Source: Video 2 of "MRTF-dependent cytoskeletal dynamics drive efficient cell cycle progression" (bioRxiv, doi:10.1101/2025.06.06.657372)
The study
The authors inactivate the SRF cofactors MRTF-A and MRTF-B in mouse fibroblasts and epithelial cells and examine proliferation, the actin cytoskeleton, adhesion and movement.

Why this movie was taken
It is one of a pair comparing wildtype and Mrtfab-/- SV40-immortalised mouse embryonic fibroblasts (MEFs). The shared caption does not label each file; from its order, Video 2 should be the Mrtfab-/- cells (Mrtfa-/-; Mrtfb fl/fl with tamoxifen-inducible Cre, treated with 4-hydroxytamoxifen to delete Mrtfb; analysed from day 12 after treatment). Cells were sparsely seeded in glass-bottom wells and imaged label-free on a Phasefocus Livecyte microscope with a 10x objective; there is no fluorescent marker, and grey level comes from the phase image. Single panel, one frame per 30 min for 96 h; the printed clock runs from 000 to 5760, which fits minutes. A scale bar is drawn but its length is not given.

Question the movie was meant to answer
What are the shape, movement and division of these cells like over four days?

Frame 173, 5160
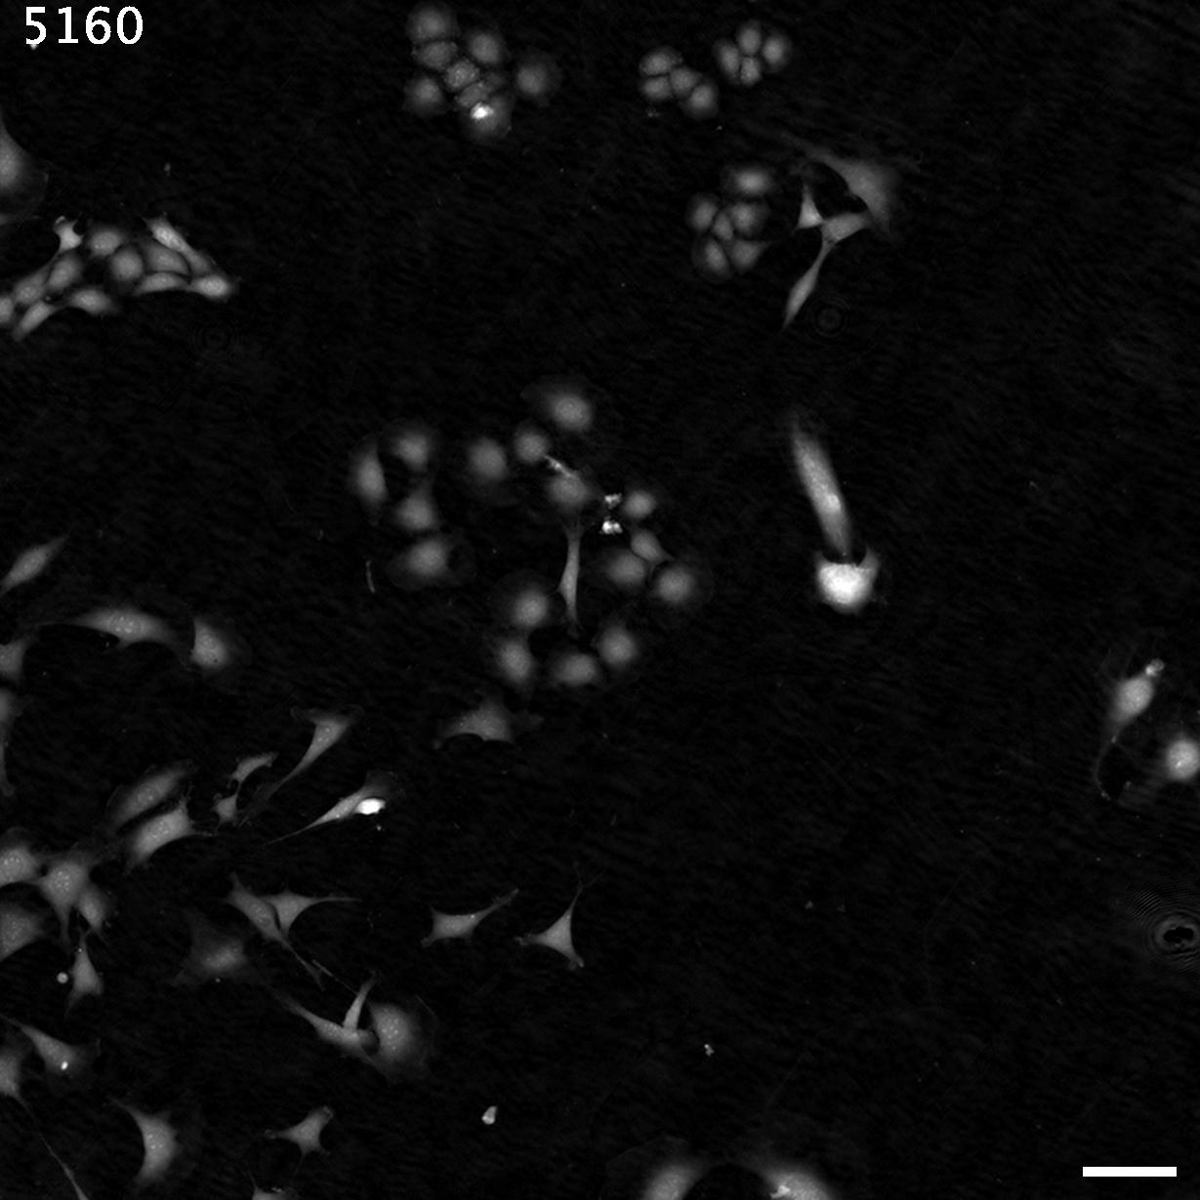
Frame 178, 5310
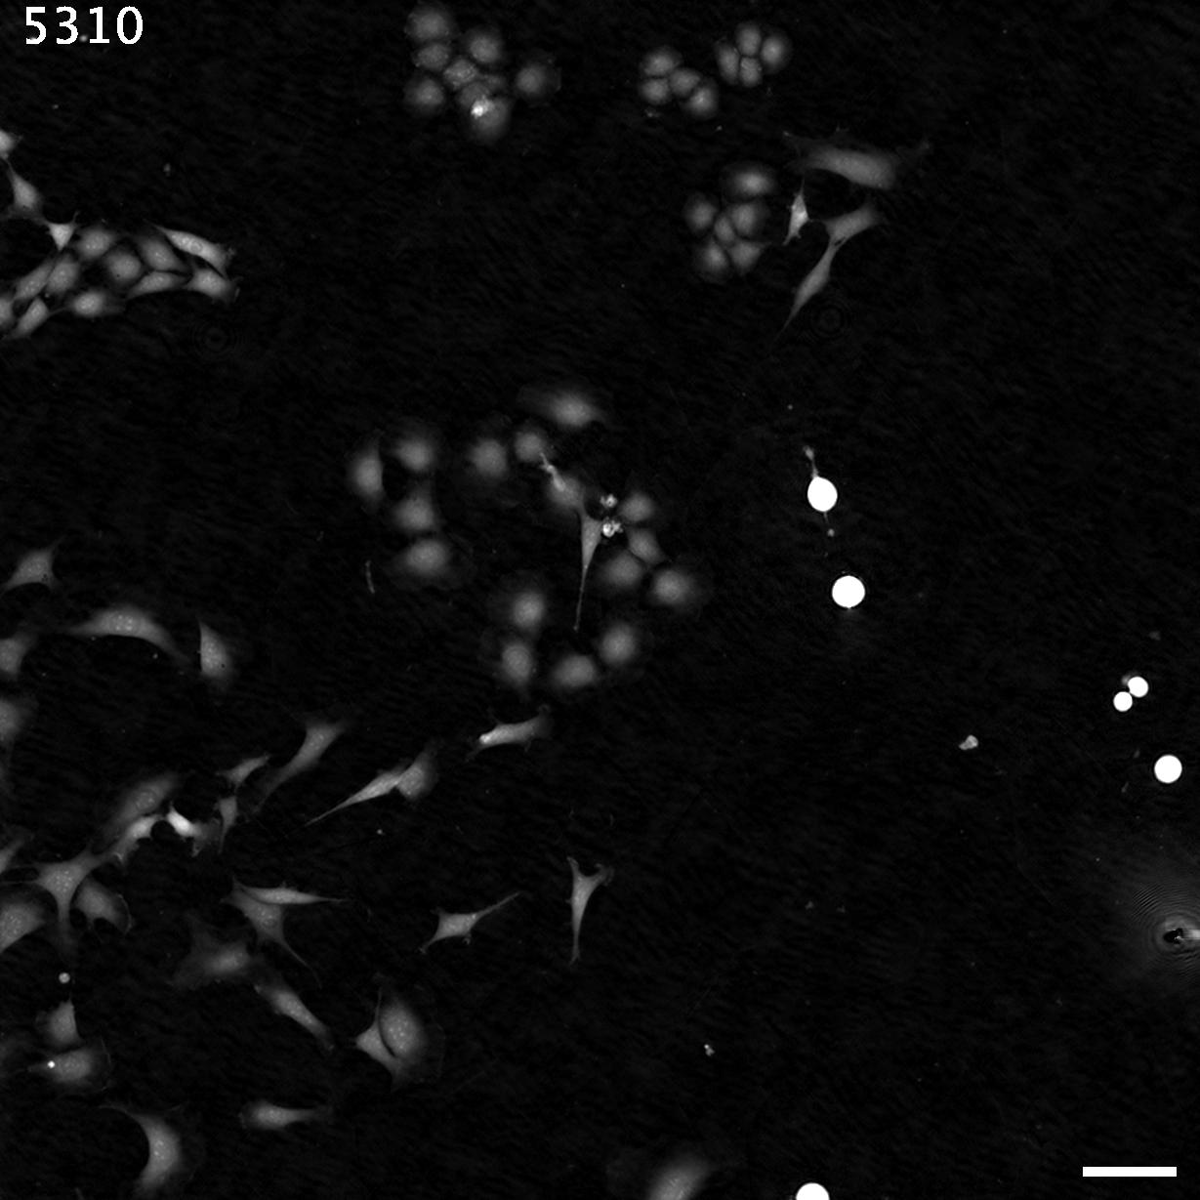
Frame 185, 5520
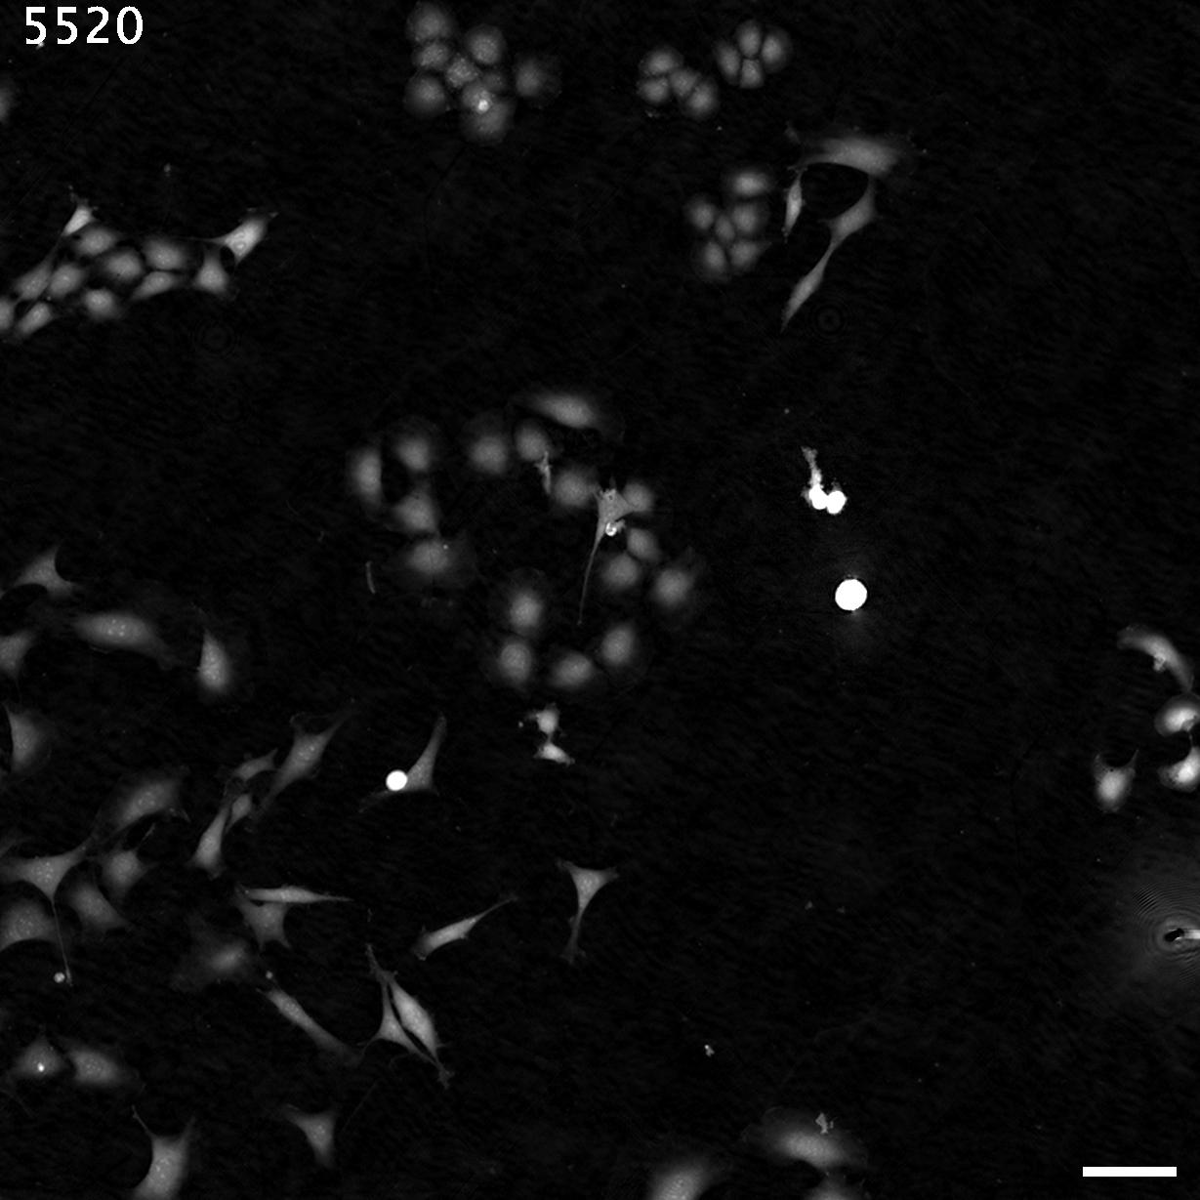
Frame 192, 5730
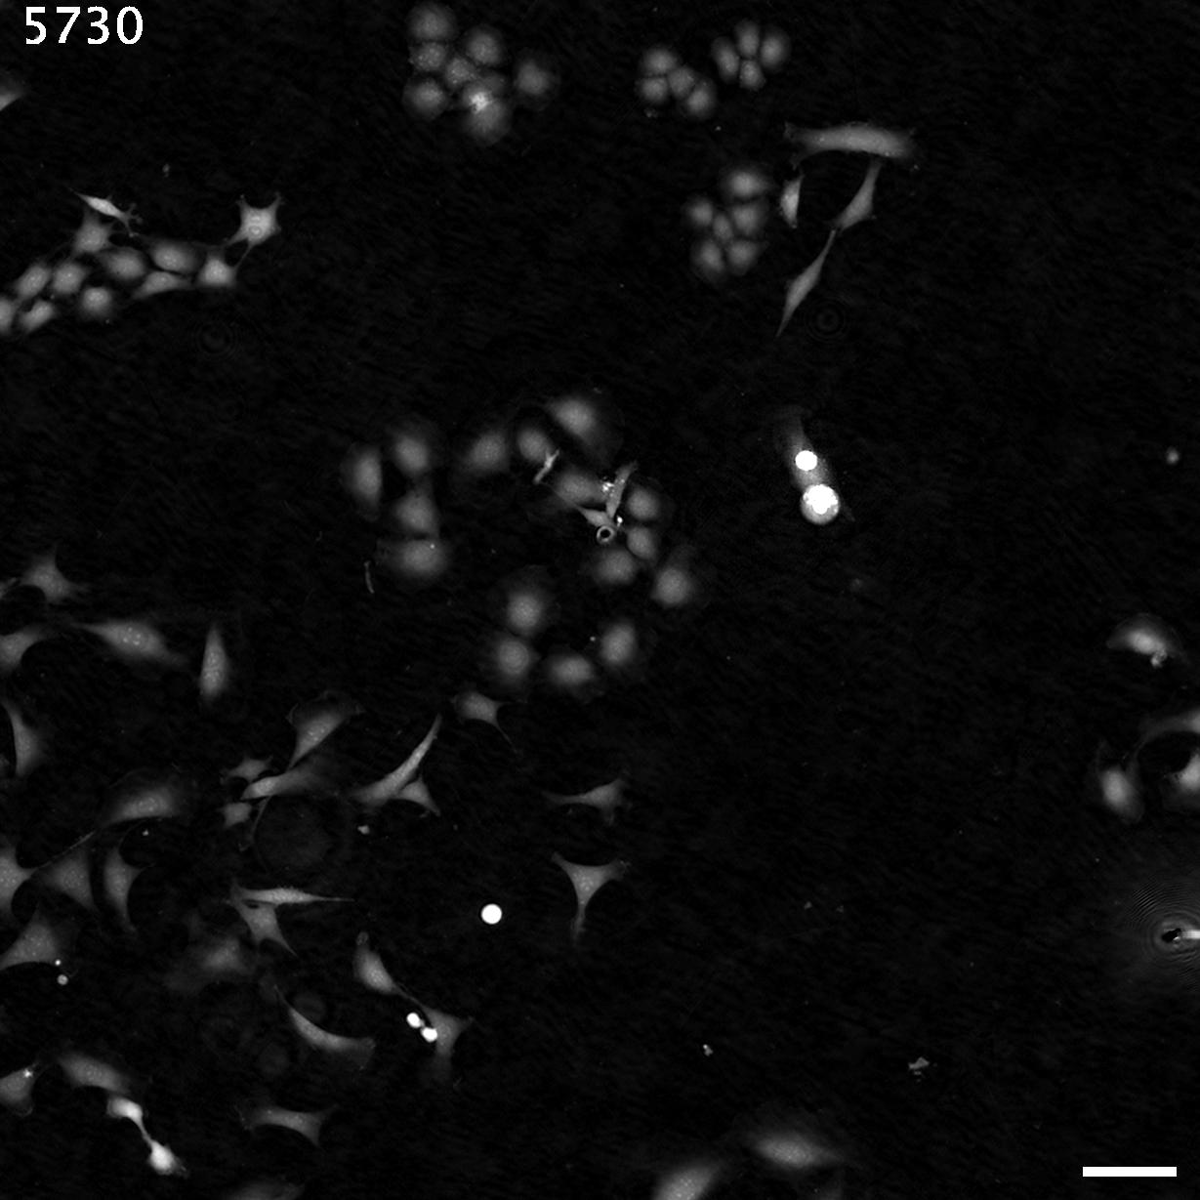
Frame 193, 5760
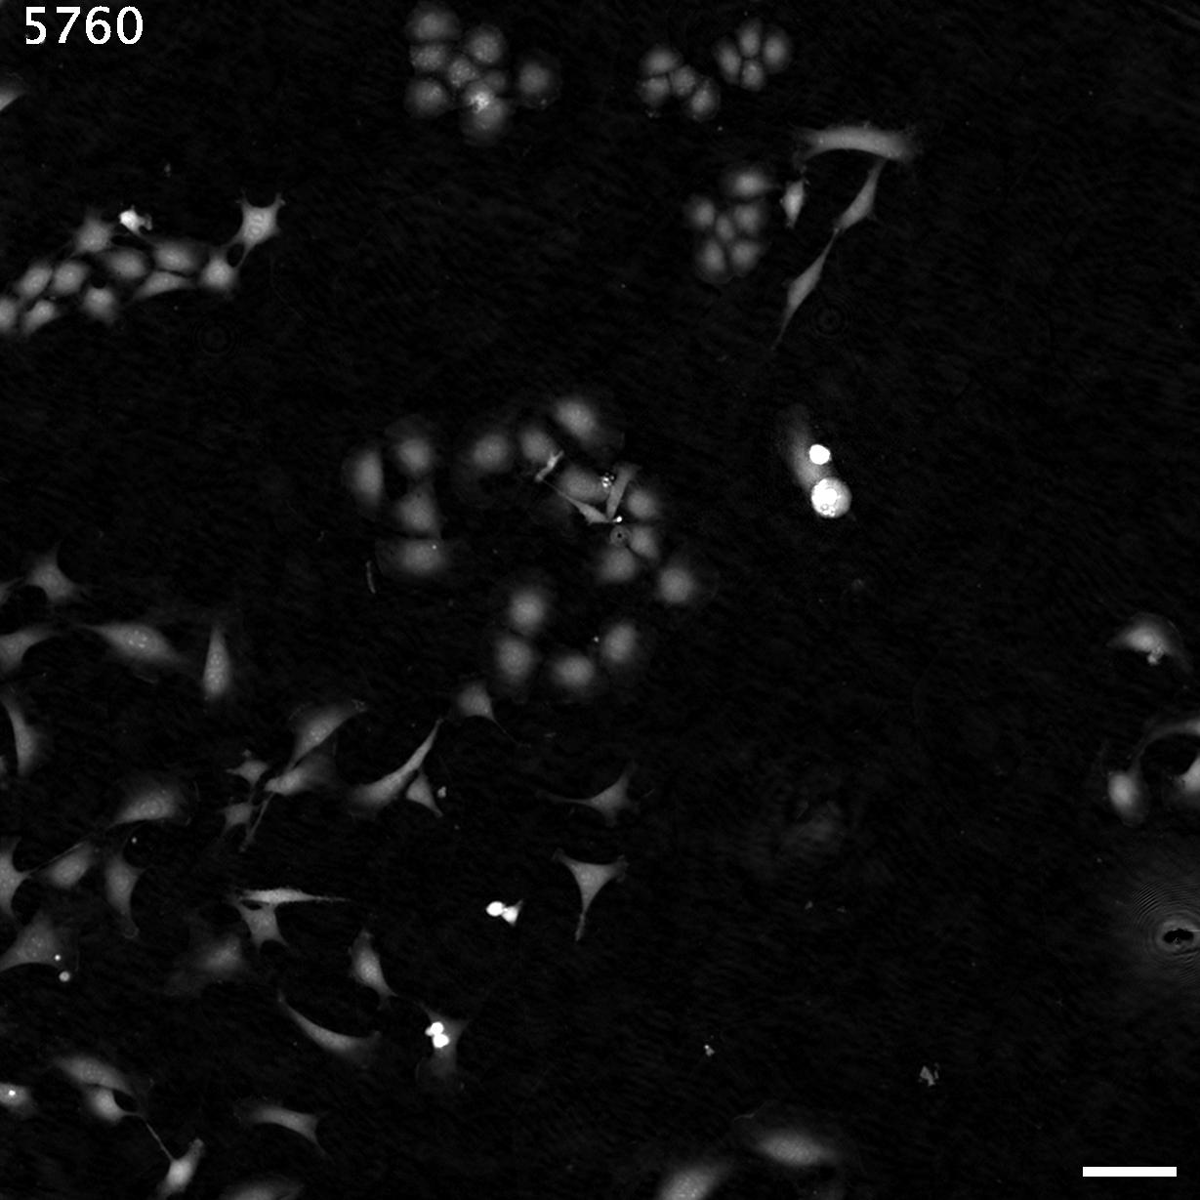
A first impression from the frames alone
Two large, long-static cells round within about 1.5 h of each other, yet leave mitosis differently: one re-spreads as a single cell with a dense ball, the other stays an uncleaved sphere for 9 h. Seen: the pair neither divides nor travels for about 87 h. The lower cell is a sphere by 5220 and never cleaves. The upper cell rounds by 5310, lobes near 5490 and by about 5670 is one elongated cell carrying a small dense ball, in roughly its old place and orientation. Most other divisions here take 1-3 h. Known: cells held in mitosis can slip out or die. Inference: these are long-arrested, possibly polyploid cells (perhaps sisters) entering a faulty mitosis, as prior cytokinesis failure, SV40 large T instability or MRTF loss could cause. Two cells, no DNA label and the end of filming limit this. The large right-edge cells divided promptly, so size alone is not enough.

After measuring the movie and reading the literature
Two outsized cells fail division; one probably dies
Two unusually large neighbouring cells rounded up 1.5 hours apart after about 86 hours without dividing: one stayed an uncleaved ball for about 7 hours and then appeared to die, the other broke into lobes and re-spread as one body carrying a dense ball, and large control cells in the same paper's movies also lobe and re-spread as one body.

Nothing here is labelled for DNA, spindle or death, so ploidy, arrest and the cause of failure are inferred. What is seen is the fate of two cells.

Two very large MRTF-null fibroblasts sit end to end for about 86 h. Their summed phase signal grows about 1.8-fold, so they are slowly growing rather than inert. The lower draws in its skirt at frames 169-172 and is a ball by 174; the upper is round by 178. Their spheres have about twice the volume of ordinary mitotic cells, if both are spheres.

The first reader's ending needs correcting. The lower ball stays uncleaved for about 7 h, then slides about 70 px onto its neighbour while debris stays fixed, blebs, and becomes a pale, granular ghost: probably death, not a 9 h sphere. The upper cell is round for about 3 h, breaks into three then two lobes, and re-spreads as one body with a dense ball. Because it lobed, failed or unequal cleavage fits better than slippage.

The other movies make this ordinary. One large wildtype cell lobes and ends as a single mound. Two untreated cells do likewise, one passing through the same body-with-ball stage before the ball vanishes. In the 4OHT-treated movie the largest sphere splits three ways through a similar ball, which resolves as three bodies appear. So the ball may be a late lobe or daughter; here filming stops too soon to tell. The 7 h sphere with death was seen once in four movies.

Several results limit even this account. Three of the five large cells here divide normally. The paper's nuclear counts (Fig S7D) show almost all cells mononucleate with or without MRTFs, so failure is rare or its products do not last, and MRTF loss is not a supported cause. Faulty division of occasional oversized SV40-immortalised fibroblasts suffices. Multipolar division of tetraploid p53-deficient MEFs is published (PMC3208627), though death is rare there; death or slippage after long arrest is published too (PMC9520339).

One loose end remains. All five large spheres appear within four frames, just after an abrupt background step shared by Videos 1 and 2. Release of cells waiting in G2 would fit the paper's raised G2/M, but the lower cell began contracting earlier, other large cells did not respond, and the coincidence was noticed afterwards. The step's cause is unknown, and anyone using the last 10 h of these films should know of it.

In the passages and figures I read (1, 6, S6, S7) the paper does not report mitotic duration or failure.

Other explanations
1) The ball is an unequal or late-spreading daughter rather than part of one failed cell (about 0.4, compatible with the main account). FOR: Video 4b, where a similar ball resolves and three bodies follow. AGAINST: in Video 3b the ball vanishes leaving one body. Here the film ends first, so undecided.
2) MRTF loss caused it (about 0.1). FOR: low F-actin (Fig 6B). AGAINST: 3 control cells do the same; 3 of 5 mutant large cells divide normally; Fig S7D shows no excess multinucleation in Mrtfab-/-.
3) The f173 disturbance contributed (about 0.3). FOR: timing in both movies. AGAINST: lower cell contracting from f169; three cells divided normally after it.
4) Lower cell was dying from the start, not mitotic (about 0.15). FOR: it never cleaves. AGAINST: smooth sphere for about 7 h before blebbing.
5) Pure mitotic slippage of the upper cell (about 0.15). AGAINST: it furrows into lobes.
6) Drift or display artefact (under 0.03): debris fixed.

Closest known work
Nearest opened: PMC3208627, live imaging of tetraploid mouse fibroblasts; p53 loss raises multipolar mitosis, ROCK inhibition lowers it, death is rare (3.7% and 1.8% in MEFs). Same: lobed or multiple division in large fibroblasts, here with p53 presumably disabled by large T. Differs: ploidy shown there, only inferred here; the lower cell's death is not its usual outcome.
PMC9520339 (opened): drug-arrested cells, fibroblasts included, die in mitosis or slip. Same: long rounding with divergent fates. Differs: microtubule drugs.
PMC6721694 and PMC13672370 (abstracts only): multipolar division of polyploid cells; slippage and cytokinesis failure as routes to genome doubling.
Searches on MRTF/SRF with polyploidy and on synchronous G2 release gave no direct match. What is left as new: only the unexplained cluster after f173.

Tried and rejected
Mutant-specific failure: rejected, 3 control cells show it. My earlier statement that Video 4b has no equivalent: wrong, the largest sphere there splits three ways. My earlier 'debris' label for (745,348): wrong, a living cell that divides normally. Frequency by genotype: not attempted; display scale and density differ between movies, and 3 further large wildtype events could not be scored because the daughters overlap neighbours. Movie-wide rise in rounding after f173: small (Video 2, 5 against mean 2.1 per six frames, mostly the large cells and daughters; Video 1, 14 against 9.4). Drift: excluded. Post-rounding mass: impossible, saturated.

